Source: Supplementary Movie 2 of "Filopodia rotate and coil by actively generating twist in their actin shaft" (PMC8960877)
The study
The authors use confocal microscopy, optical tweezers and modelling to study how filopodia, thin actin-filled protrusions of the cell surface, move and change shape in several cell types, on glass or inside a collagen matrix.

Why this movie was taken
It shows filopodia surrounded by matrix fibres rather than free on glass. A KPC (KP R172H C) cell is embedded in a 4 mg/ml collagen I gel. Cyan is Lifeact-7, a label for F-actin (called EGFP in the captions, mEmerald in the text and methods). Gray is light reflected from the collagen I. There is one panel. The images come from confocal Z-stacks taken over time, in the figure shown as Z-projections. The movie spans 450 s in 30 frames, so about 15 s per frame if evenly spaced; no clock is visible in the frames seen. Scale bar 5 µm. Red arrows, where present, were added by the authors. The lower part of the last frame is black, possibly an incomplete acquisition.

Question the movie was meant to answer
How do the shape and position of filopodia change over time, if at all, when the cell is surrounded by collagen?

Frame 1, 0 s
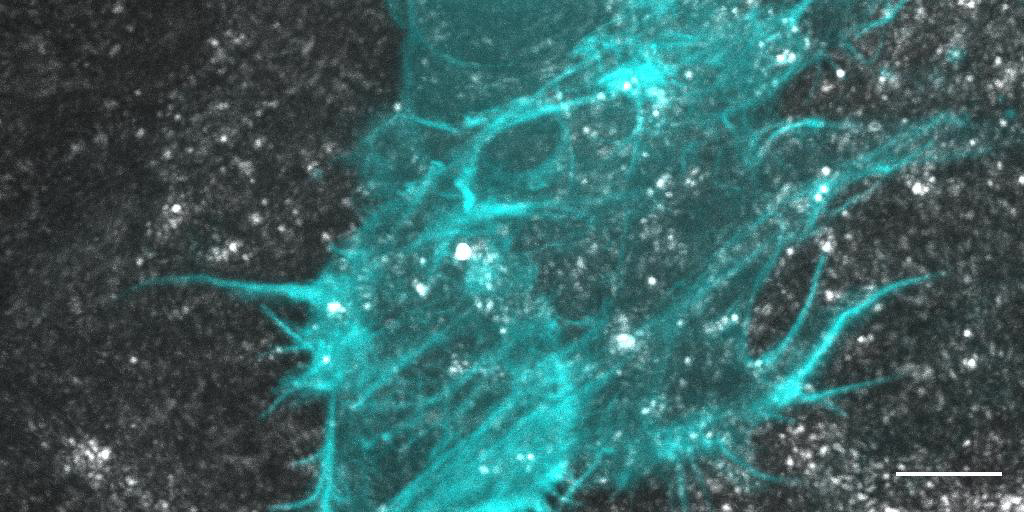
This is a KPC cell, a pancreatic cancer cell carrying mutant p53, embedded in collagen I and probing it with filopodia. Lifeact marks its F-actin: stress-fibre-like bundles cross the cell body, and thinner protrusions leave its margins. In filopodia generally, parallel actin filaments cross-linked by proteins such as fascin grow at the tip, while the bundle is drawn rearward and its base is anchored in the cortex. Work in other cells shows that filopodia can also sweep, bend and rotate, and that integrins can grip matrix and pass pulling forces to it. The experiment asks whether such movement and shape change persist when fibres crowd the filopodium and could block or hold it.

At the start, the cell already has many filopodia. One, about 9 µm long, reaches into the gel from the left margin, above a cluster of shorter ones. On the opposite side, a branched-looking protrusion tapers from a thick, actin-rich base and bends along its length, beside another curved one. These bends could reflect internal stress in the actin, deflection by collagen or adhesion to it; one frame cannot separate these. Reflection shows the collagen mostly as specks, probably missing many fibres, so contacts cannot be assigned yet.

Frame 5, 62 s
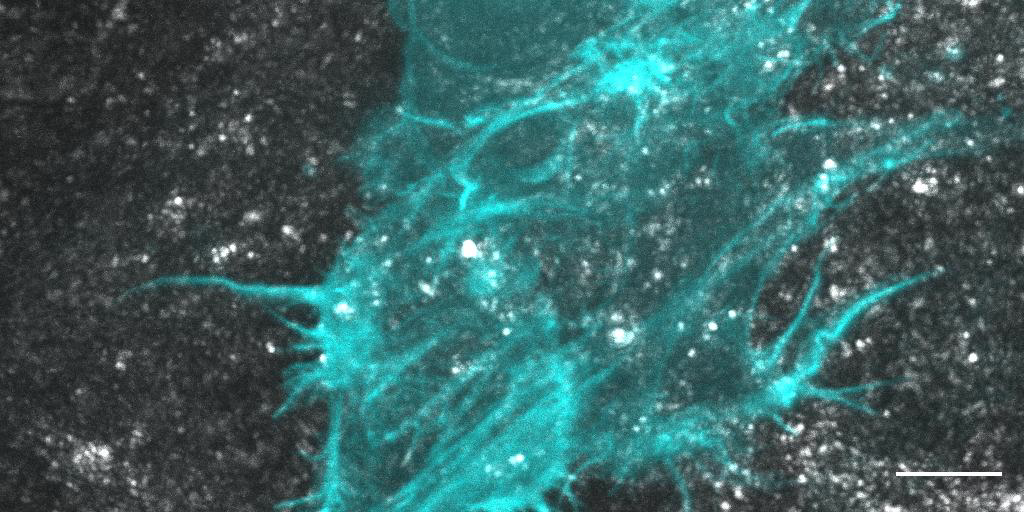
The actin bundle in the thick, curved filopodium buckles. Its smooth bend sharpens by 16 s, becomes an S-shaped kink by 31 s, then shifts roughly 1 µm toward the base, with a second, smaller crook behind it by 62 s. Tip and base stay nearly in place, so the shaft gains path length between them, by growth or by rotating bends into the projection plane. Pulling alone should straighten a shaft held at both ends, so compression or built-up twist fits better. Probably myosin in the cortex turns or draws in the bundle while matrix resists its outer part. The kink's drift, near 1.5 µm/min, could be carried by retrograde flow, but no marks on the actin test this.

Neighbours from the same base behave differently: the lower branch of a forked filopodium extends by over 1 µm, presumably by tip polymerization, and a short one below, faint at first, becomes distinct. Across the cell, the long filopodium keeps its reach while a shallow bend in its shaft slides about 0.7 µm toward the cell. Inward drift beside a steady tip would fit a treadmilling bundle, drawn in at the base as it grows at the tip. Shape change therefore continues within collagen, filopodium by filopodium.

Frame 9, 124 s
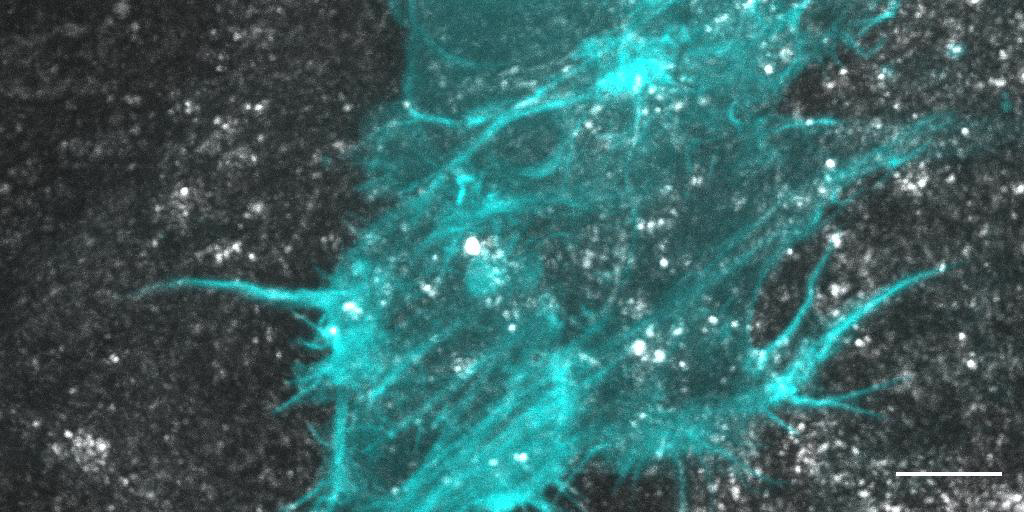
The buckle in the thick filopodium travels on into its base. Its S-shaped kink moves another 0.8 µm toward the cell by 93 s, at about its earlier speed, and softens near the hub, leaving one smooth arc that runs into a broader, more diffuse actin base by 124 s. The tip meanwhile advances by about 0.9 µm. Retrograde flow or myosin pulling in the cortex could carry the kink out of the shaft, while polymerization, or slack released as the kink straightens, moves the tip outward. In HeLa filopodia, tip-complex patches move rearward with the actin at about 1.9 µm/min (PMC6689027), so the kink's pace is plausible for flow. Rotation of a bent shaft could look similar.

The neighbouring filopodium ends beside a bright collagen speck throughout, a candidate contact, while a mild mid-length bend drifts about 0.9 µm toward the cell. The fork's shared shaft bows by about 0.4 µm beside the hub from 78 s. Across the cell, the long filopodium's bend slides inward by a further 0.8 µm with little loss of reach. Inward-moving bends in separate filopodia suggest a shared transport process. No collagen is clearly dragged along, so pulling on the matrix is not shown.

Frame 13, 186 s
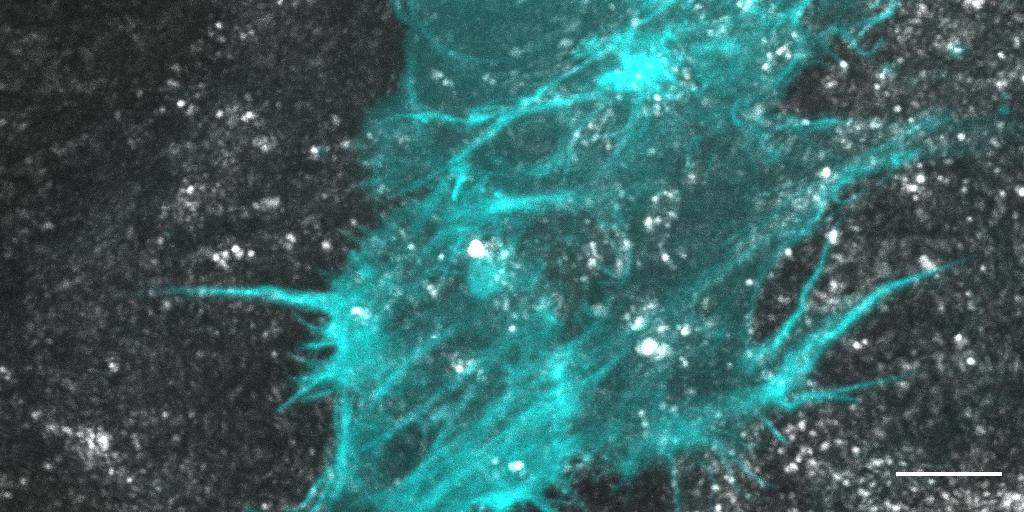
The long filopodium straightens its outer end while its shaft bend runs toward the cell. The outer end begins hooked, loses most of that arch by 155 s, and lies nearly flat along its axis by 186 s, with its visible reach about 0.5 µm shorter. The bend moves about 1.6 µm inward over the same minute and sharpens. If it marks the actin, the bundle is flowing in at roughly 1.5 µm/min and growth at the tip nearly keeps pace, because the shaft beyond the bend lengthens by more than 1 µm. A bend rolling along a turning bundle, or a faint tip swinging out of the imaged depth, could give a similar picture.

Across the cell, the thick filopodium keeps its smooth arc and nearly the same reach, while the actin hub at its base becomes less compact. The neighbour still ends beside the bright collagen speck, but its mid-length bend moves roughly 0.7 µm toward the base. The fork's bow also draws in toward the hub and flattens, as its lower branch shortens by about 1 µm. Several bends thus move toward the cell while the tips respond differently.

In the cell body, an actin bundle becomes prominent from 155 s, by assembly or by moving into view.

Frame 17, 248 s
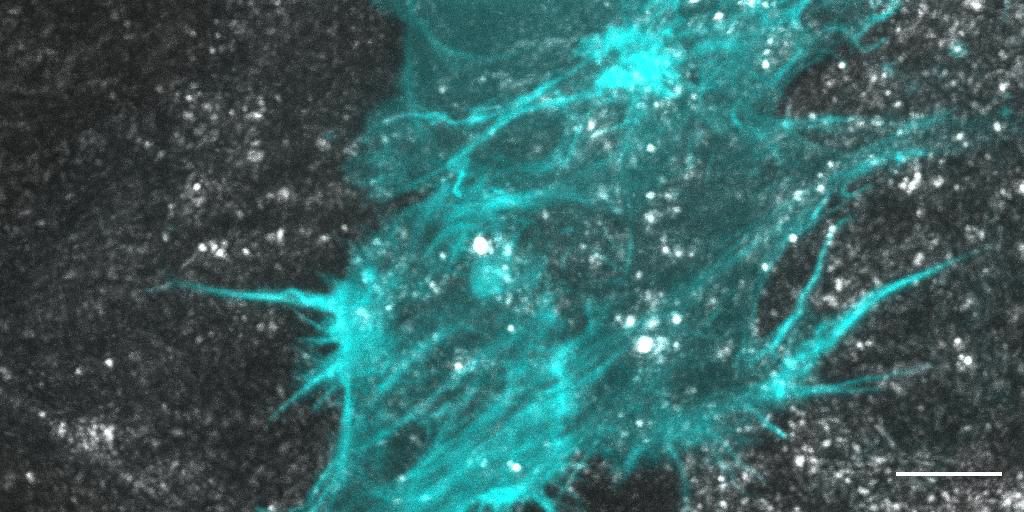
The filopodia move into a phase of extension and pivoting. The thick filopodium keeps its arc while its tip advances by nearly 1 µm, presumably as actin polymerization outpaces rearward flow, and the hub at its base condenses again by 217 s. The lower fork branch straightens and regains about 1 µm, roughly what it had lost.

The neighbour's bend stops drifting toward the base. By 248 s a faint tip curves past the collagen speck, which has dimmed, so the speck is not a fixed endpoint and the idea of a firmly held tip is weaker. Growth past the fibre or rotation of a hidden tip into the projection would both fit.

The long filopodium's travelling bend moves another 1 µm inward and sharpens into a small kink close to its base. Actin carried inward and compressed against the base could sharpen it, as could a turning base with drag from matrix; from 202 s the outer half also tilts by about 0.5 µm. The faint tip shows a hook again, with a second prong beside it from about 233 s. Its return suggests that the earlier shortening was partly a tip out of view. The cell-body bundle fades.

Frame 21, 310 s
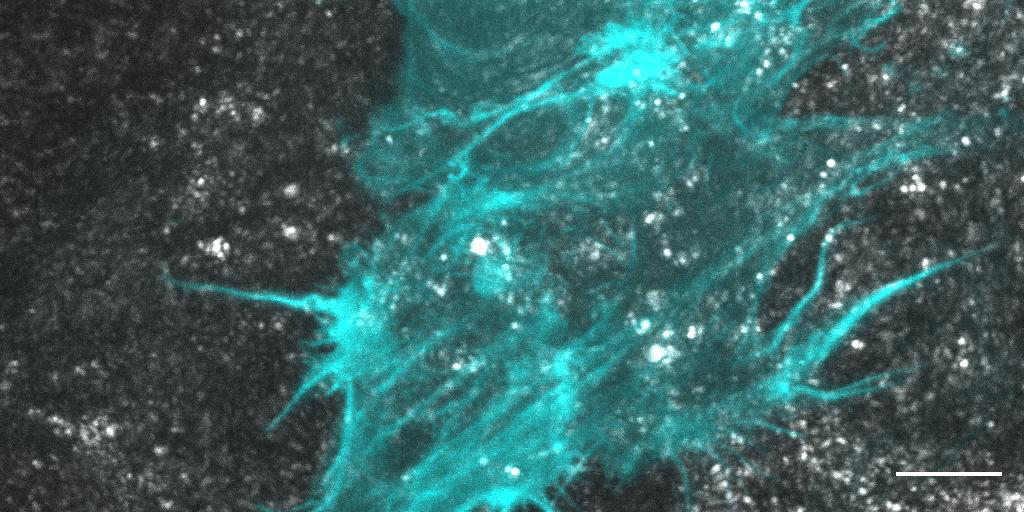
Bending now builds in the filopodia beside the thick one. The neighbour extends its faint tip by about 1 µm beyond the cluster of collagen specks, roughly half of it by 279 s, probably by polymerization or by swinging into view. Its shaft turns sharply at the specks and develops a stronger opposite bend nearer the cell, making an S. The elbow stays beside the specks, suggesting that the fibre touches the shaft's side and acts as a pivot rather than holding its tip. A slanted fibre or twist in the actin bundle could give the same shape.

The fork's shared shaft stays fairly straight until 279 s, then bows again by about 0.3–0.4 µm near its base by 310 s. Compression against matrix, or rotation of a bent shaft, could explain this. A short filopodium below swings to a shallower angle and dims.

Across the cell, the long filopodium's bend reaches the cell margin by about 279 s and is gone by 295 s, after crossing some 4.5 µm of shaft at about 1 µm/min. It apparently enters the cortex there, as bundled actin carried by retrograde flow would. The tip's outward prong fades between 295 and 310 s, leaving a sharp sideways hook, and a shorter filopodium below lengthens by roughly 0.5 µm. The thick filopodium keeps its arc, so deformation remains individual rather than cell-wide.

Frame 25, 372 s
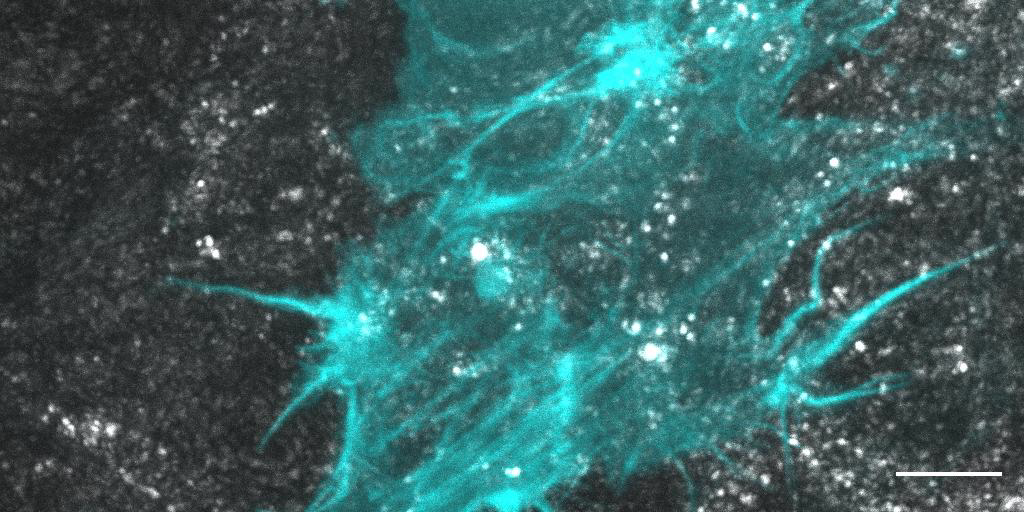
The actin bundle of the neighbouring filopodium now buckles beside the thick one. Its inner bend sharpens into an elbow and moves about 0.6 µm toward the cell, steadily through the interval, while its outer elbow stays at the collagen specks and the faint tip gains up to about 0.5 µm. This supports a lateral pivot at the fibre, with retrograde flow probably carrying the bend inward as twist or compression sharpens it; a rotating bent shaft could look similar. The specks and outer elbow shift about 0.3 µm inward together, but specks off the filopodium also move, so pulling by the shaft is not shown. The fork's basal bow deepens and shifts inward by roughly 0.8 µm.

The thick filopodium instead flattens its arc while its tip creeps outward by about 0.3 µm or more, consistent with extension or tension along the shaft. Its hub narrows and elongates. Below it, a faint downward-pointing outer segment appears at 341 s, and by 372 s a thin protrusion over 4 µm long joins the hub. Showing its outer part first, it probably swung or bent into view more than it grew.

Across the cell, the long filopodium loses its hook by 326 s and forms a new mild mid-shaft bend by 341 s, which also drifts inward, while a shorter one below extends by nearly 1 µm. Opposite shape changes thus coexist in collagen.

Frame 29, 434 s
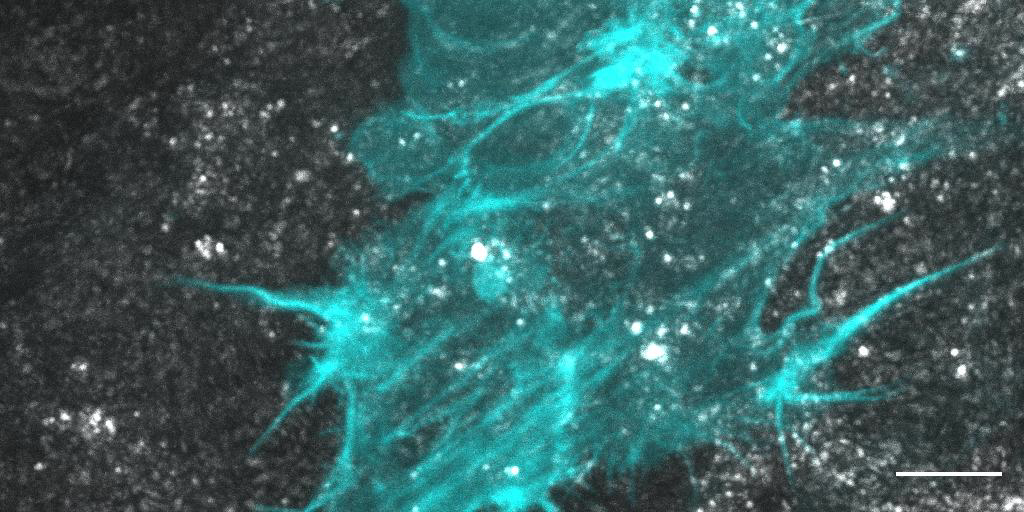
The forked filopodium loses its basal bow as its neighbour's buckle tightens. The bow draws about 0.6 µm toward the actin hub by 403 s, leaving a small hook at the base that is gone by 419 s, as the straightened shaft swings level. An inward-moving bend that disappears at the hub supports retrograde flow drawing bent actin into the cortex, though rotation of a curved shaft remains possible. Its outer end shifts sideways by about 0.5 µm, so collagen is not holding that end rigidly.

The neighbour's elbow keeps moving toward the cell, by about 0.4 µm and more slowly than before, while the shaft on its cell side bends into a tighter zigzag by 434 s. Its tip gains roughly 1 µm beyond the specks, probably by polymerization, and the outer elbow stays beside them, again fitting a lateral pivot. Inward transport of the bend alongside tip growth fits a treadmilling bundle that meets resistance between the pivot and the base.

The thick filopodium changes little, and the thin protrusion below the hub persists. Across the cell, the long filopodium's second bend deepens and moves about 0.8 µm inward as its tip keeps its reach, so the inward travel seen earlier in this filopodium recurs.

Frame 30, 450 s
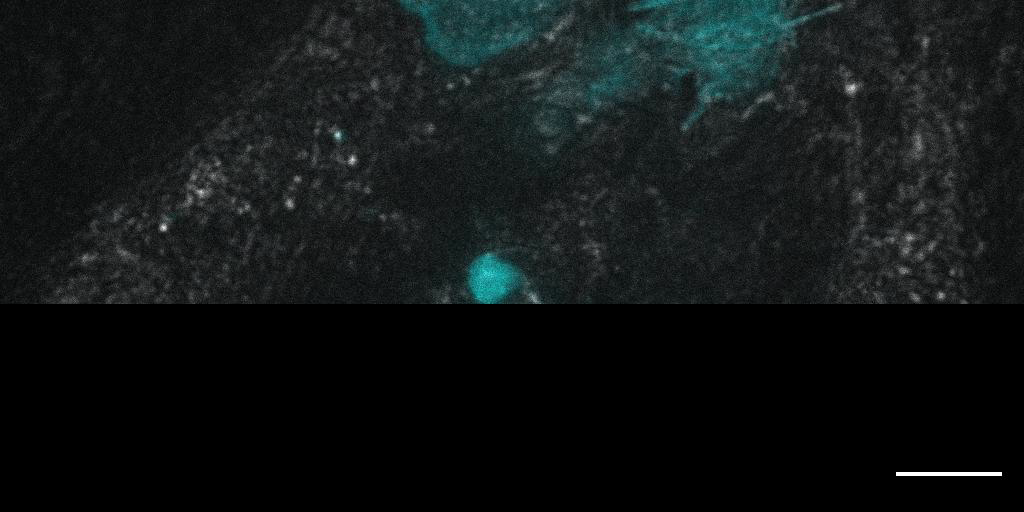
No filopodial response can be read from this last time point. The cell's F-actin and the collagen pattern change everywhere at once, and the lower field is blank, so the stack was probably cut short and this view holds only one or a few depths. The outer shafts of the long, thick and neighbouring filopodia are missing even within the scanned region. They most likely lie at other depths rather than having retracted together within 15 s.

The partial view does suggest how the cell is arranged in depth. A rounded, Lifeact-positive body about 2 µm across sits where a fainter one lay in the projection, perhaps a bleb or bulge cut in cross-section. Short, fairly straight spikes, probably filopodia, leave the upper part of the cell.

Up to 434 s, filopodia in collagen buckled, straightened, pivoted and extended individually. Since the cell spans several depths, hidden axial rotation remains a real alternative to length change.

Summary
This KPC cell keeps a set of F-actin-bundled filopodia moving inside collagen, each following its own course. A shared pattern runs through them: bends form along the shaft and travel toward the cell, while tips hold their place, advance or withdraw. Tip polymerization probably lengthens the bundles, while retrograde flow and cortical myosin draw them in or turn them, and contact with matrix may bend them. Lifeact shows only the resulting shapes, so these forces are inferred.

By 31 s the thick filopodium kinked into an S, and by about 93 s the kink had travelled into the base, leaving an arc. Its tip advanced by roughly 2.5–3 µm in all by 372 s. In the long filopodium across the cell, a shallow bend crossed about 4.5 µm of shaft and vanished at the margin by 295 s; a second followed from 341 s. Its neighbour across the cell, beside the thick one, passed a collagen speck by 248 s and formed an S by 310 s, whose sharpening inner elbow moved about 1 µm toward the cell by 434 s. The fork's shared shaft bowed twice, from 78 s and again by 310 s, each time drawing in and straightening. The 450 s view is an incomplete stack and shows no response.

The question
Yes, filopodia keep changing shape and position when collagen surrounds the cell. They buckle, straighten, pivot and extend within tens of seconds, and neighbours differ at the same moment. The movie answers the descriptive question clearly, through 0–93 s for the thick filopodium's buckle, 0–295 s for the long filopodium's travelling bend and 310–434 s for the neighbour's elbow and the fork's bow.

It answers only partly how they do so. Projection hides axial rotation and confuses length with tilt, and reflection misses many fibres, so neither twisting, contact nor pulling is established. With one cell and no glass comparison here, the movie cannot say whether collagen slows or alters the dynamics.

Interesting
First, bends moved toward the cell in four filopodia, mostly at about 0.4–1.5 µm/min, including the long one, whose tip withdrew far less than its bend travelled. Retrograde flow balanced by tip growth would do this; rearward movement with the actin at about 1.9 µm/min is reported in HeLa filopodia (PMC6689027). I am confident of the movement, less of the cause. Photobleached marks on the actin, with 3D tracking and myosin inhibition, would separate flow from rotation.

Second, a dense F-actin patch in the upper cell body spread from 0 to about 310 s, its brightest part roughly doubling, and stayed large. It could be new assembly, contraction gathering filaments or an adhesion-rich site. I am fairly sure it enlarged, unsure why. Imaging Arp2/3, myosin and paxillin would help.

Third, the gel itself shifts. A collagen cluster about 11 µm from the cell margin, on the long filopodium's side, moved about 1.3 µm by 434 s, mostly parallel to that margin, while the cell body stayed nearly still. The specks at the neighbour's elbow moved about 0.5 µm toward the cell, but other specks nearby moved too. Cell traction or gel relaxation could explain this, and confidence in traction is low; fiducial beads and a cell-free region would test it.

